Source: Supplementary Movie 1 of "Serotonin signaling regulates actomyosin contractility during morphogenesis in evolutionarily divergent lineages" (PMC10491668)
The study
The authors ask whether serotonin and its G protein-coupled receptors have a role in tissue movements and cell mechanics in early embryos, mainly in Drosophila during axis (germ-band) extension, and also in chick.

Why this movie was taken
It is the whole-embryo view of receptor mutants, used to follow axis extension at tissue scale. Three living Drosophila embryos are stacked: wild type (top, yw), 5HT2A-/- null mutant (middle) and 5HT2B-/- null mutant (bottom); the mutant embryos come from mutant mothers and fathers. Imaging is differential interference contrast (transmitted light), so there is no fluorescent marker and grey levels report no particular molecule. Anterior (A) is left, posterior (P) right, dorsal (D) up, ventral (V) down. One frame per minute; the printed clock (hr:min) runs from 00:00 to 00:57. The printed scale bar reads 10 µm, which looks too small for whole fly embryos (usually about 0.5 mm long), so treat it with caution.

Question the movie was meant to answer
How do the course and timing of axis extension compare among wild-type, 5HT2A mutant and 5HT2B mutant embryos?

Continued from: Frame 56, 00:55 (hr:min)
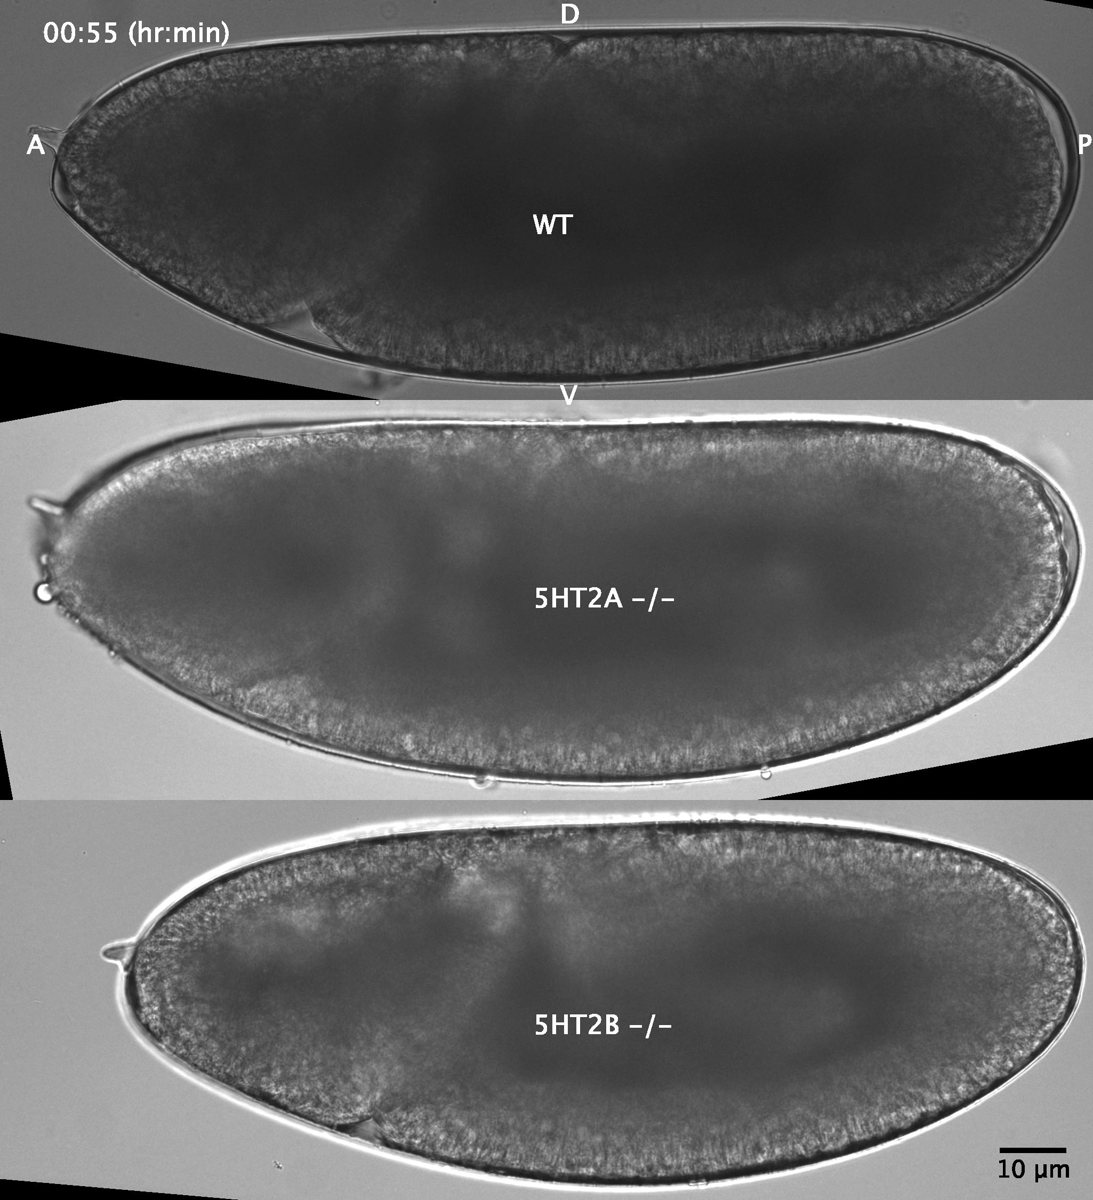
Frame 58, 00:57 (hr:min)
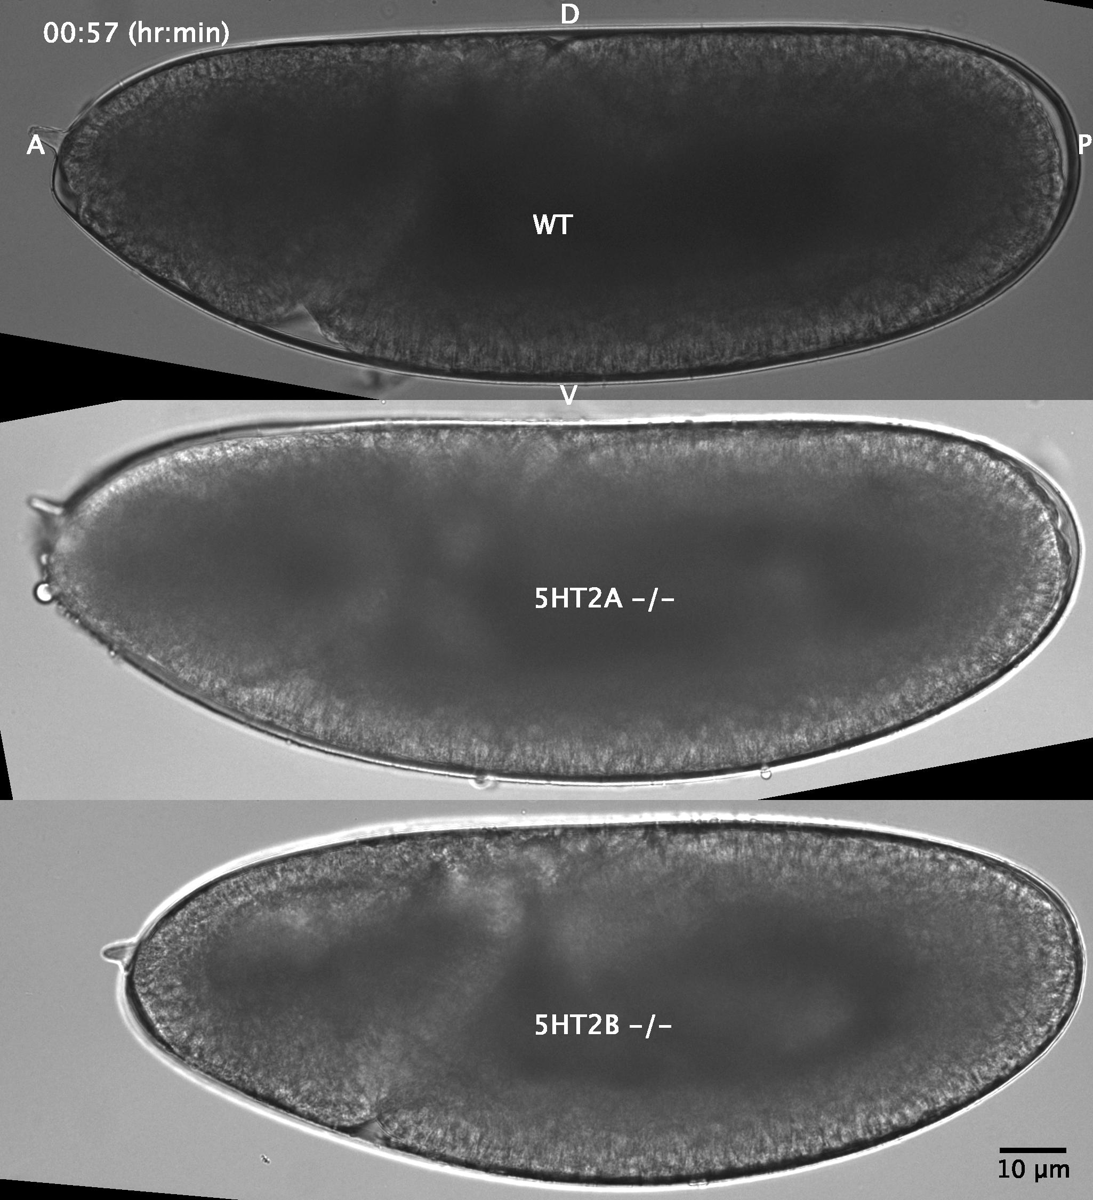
The germ band is still in its slow tail: over these two minutes the wild-type midgut opening shifts only a hair toward the head and becomes a little shallower. The mutants show no clear advance; 5HT2A-/- trunk cells still drift forward and those of 5HT2B-/- have almost stopped. The ventral head-trunk clefts in wild type and 5HT2B-/- persist, as does the posterior gap beneath the vitelline membrane in wild type and 5HT2A-/-, so these tissues seem close to a steady shape.

Taken together, all three embryos gastrulate, internalise their pole cells and extend, so neither receptor is strictly required. Trunk flow peaked at about 3% of egg length per minute in wild type, 2% in 5HT2A-/- and 1.7% in 5HT2B-/-, and both mutants slowed later. 5HT2A-/- caught up with wild type; 5HT2B-/- ends about 6% of egg length short. A late start could explain the 5HT2A-/- delay, but not by itself its lower peak and longer course. One embryo per genotype, of unmatched age, cannot settle this. Nor can transmitted light show the cause, and it may differ: companion movies from the study show less Myosin II than control in the 5HT2A-/- ectoderm but more in 5HT2B-/-, so reduced contractility is plausible only for the first.

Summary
Each embryo turns a single-layered blastoderm around yolk into a folded, elongating body. At 00:00 all three have columnar epithelium and posterior pole cells. By 00:05 the posterior plate tilts dorsally, and by 00:12 the cephalic furrow and dorsal folds are present, the cephalic furrow most fully in wild type. The extending germ band then rounds the posterior pole and carries the sinking midgut pocket toward the head, with the pole cells largely out of view by about 00:18. Known drivers are cell intercalation by polarised Myosin II and pull from the invaginating midgut (PMC4636290); neither molecules nor cell rearrangements are visible here. The wild-type opening reaches roughly a third of egg length from the posterior pole at 00:18, two fifths at 00:23, somewhat under half at 00:39 and about half at 00:57. Wild-type trunk cells slow sharply around 00:27, then keep streaming steadily although the opening barely moves, so tissue is probably rolling into the pocket or shortening. The dorsal folds relax as the germ band advances, while a ventral head-trunk cleft remains in wild type and 5HT2B-/- at the end.

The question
Both mutants gastrulate and extend, but in these embryos extension is slower and more drawn out than in wild type. Ventral trunk flow toward the posterior pole peaks at about 3% of egg length per minute in wild type (00:12–00:15), 2% in 5HT2A-/- (00:15–00:18) and 1.7% in 5HT2B-/- (about 00:09–00:15). It drops to the slow rate at about 00:27 in wild type, 00:39 in 5HT2B-/- and 00:47 in 5HT2A-/-. 5HT2A-/- lags at 00:12, moves its opening fastest around 00:18–00:23, and matches wild type's relative position by 00:47; late onset could explain the delay, but not alone the lower peak and longer course. 5HT2B-/- is level with wild type at 00:12 despite its head start, then falls behind and ends at about 45% of egg length against about 52%. The cause may differ: companion movies show Myosin II below control in 5HT2A-/- but above it in 5HT2B-/-. One embryo per genotype, with unmatched ages and perhaps unmatched roll, cannot establish a receptor effect or its mechanism.

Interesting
First, at 00:18–00:23 the 5HT2B-/- pocket closes to a slit: tissue behind it advances at wild-type speed or slightly faster, but the dorsal epithelium ahead moves at only about a third of wild-type speed. The dorsal tissue may resist, or invagination and extension may be partly uncoupled. Confidence is moderate for the movement, low for the cause. Tracking membranes in age-matched embryos and laser-cutting dorsal tissue would test this.

Second, wild-type epithelium leaves the posterior vitelline membrane at 00:23, is close again by 00:39 and separates again by 00:55; 5HT2A-/- also separates late, 5HT2B-/- hardly. This could report changing tension around the bend. Confidence is moderate for the movement, low for the genotype difference. Laser ablation and myosin imaging in several embryos would help.

Third, the wild-type ventral head-trunk cleft appears with the cephalic furrow by 00:12, narrows by 00:23, and reopens from about 00:39, staying wide to the end; in 5HT2A-/- it opens late and closes by 00:54. The cephalic furrow is known to absorb compression between head and trunk before it unfolds (PMC12527948), so a reopening remnant might do the same, but confidence in this is low. Comparing it with the later ectopic folds of *eve* or *btd* mutants, which lack the furrow, would test this.

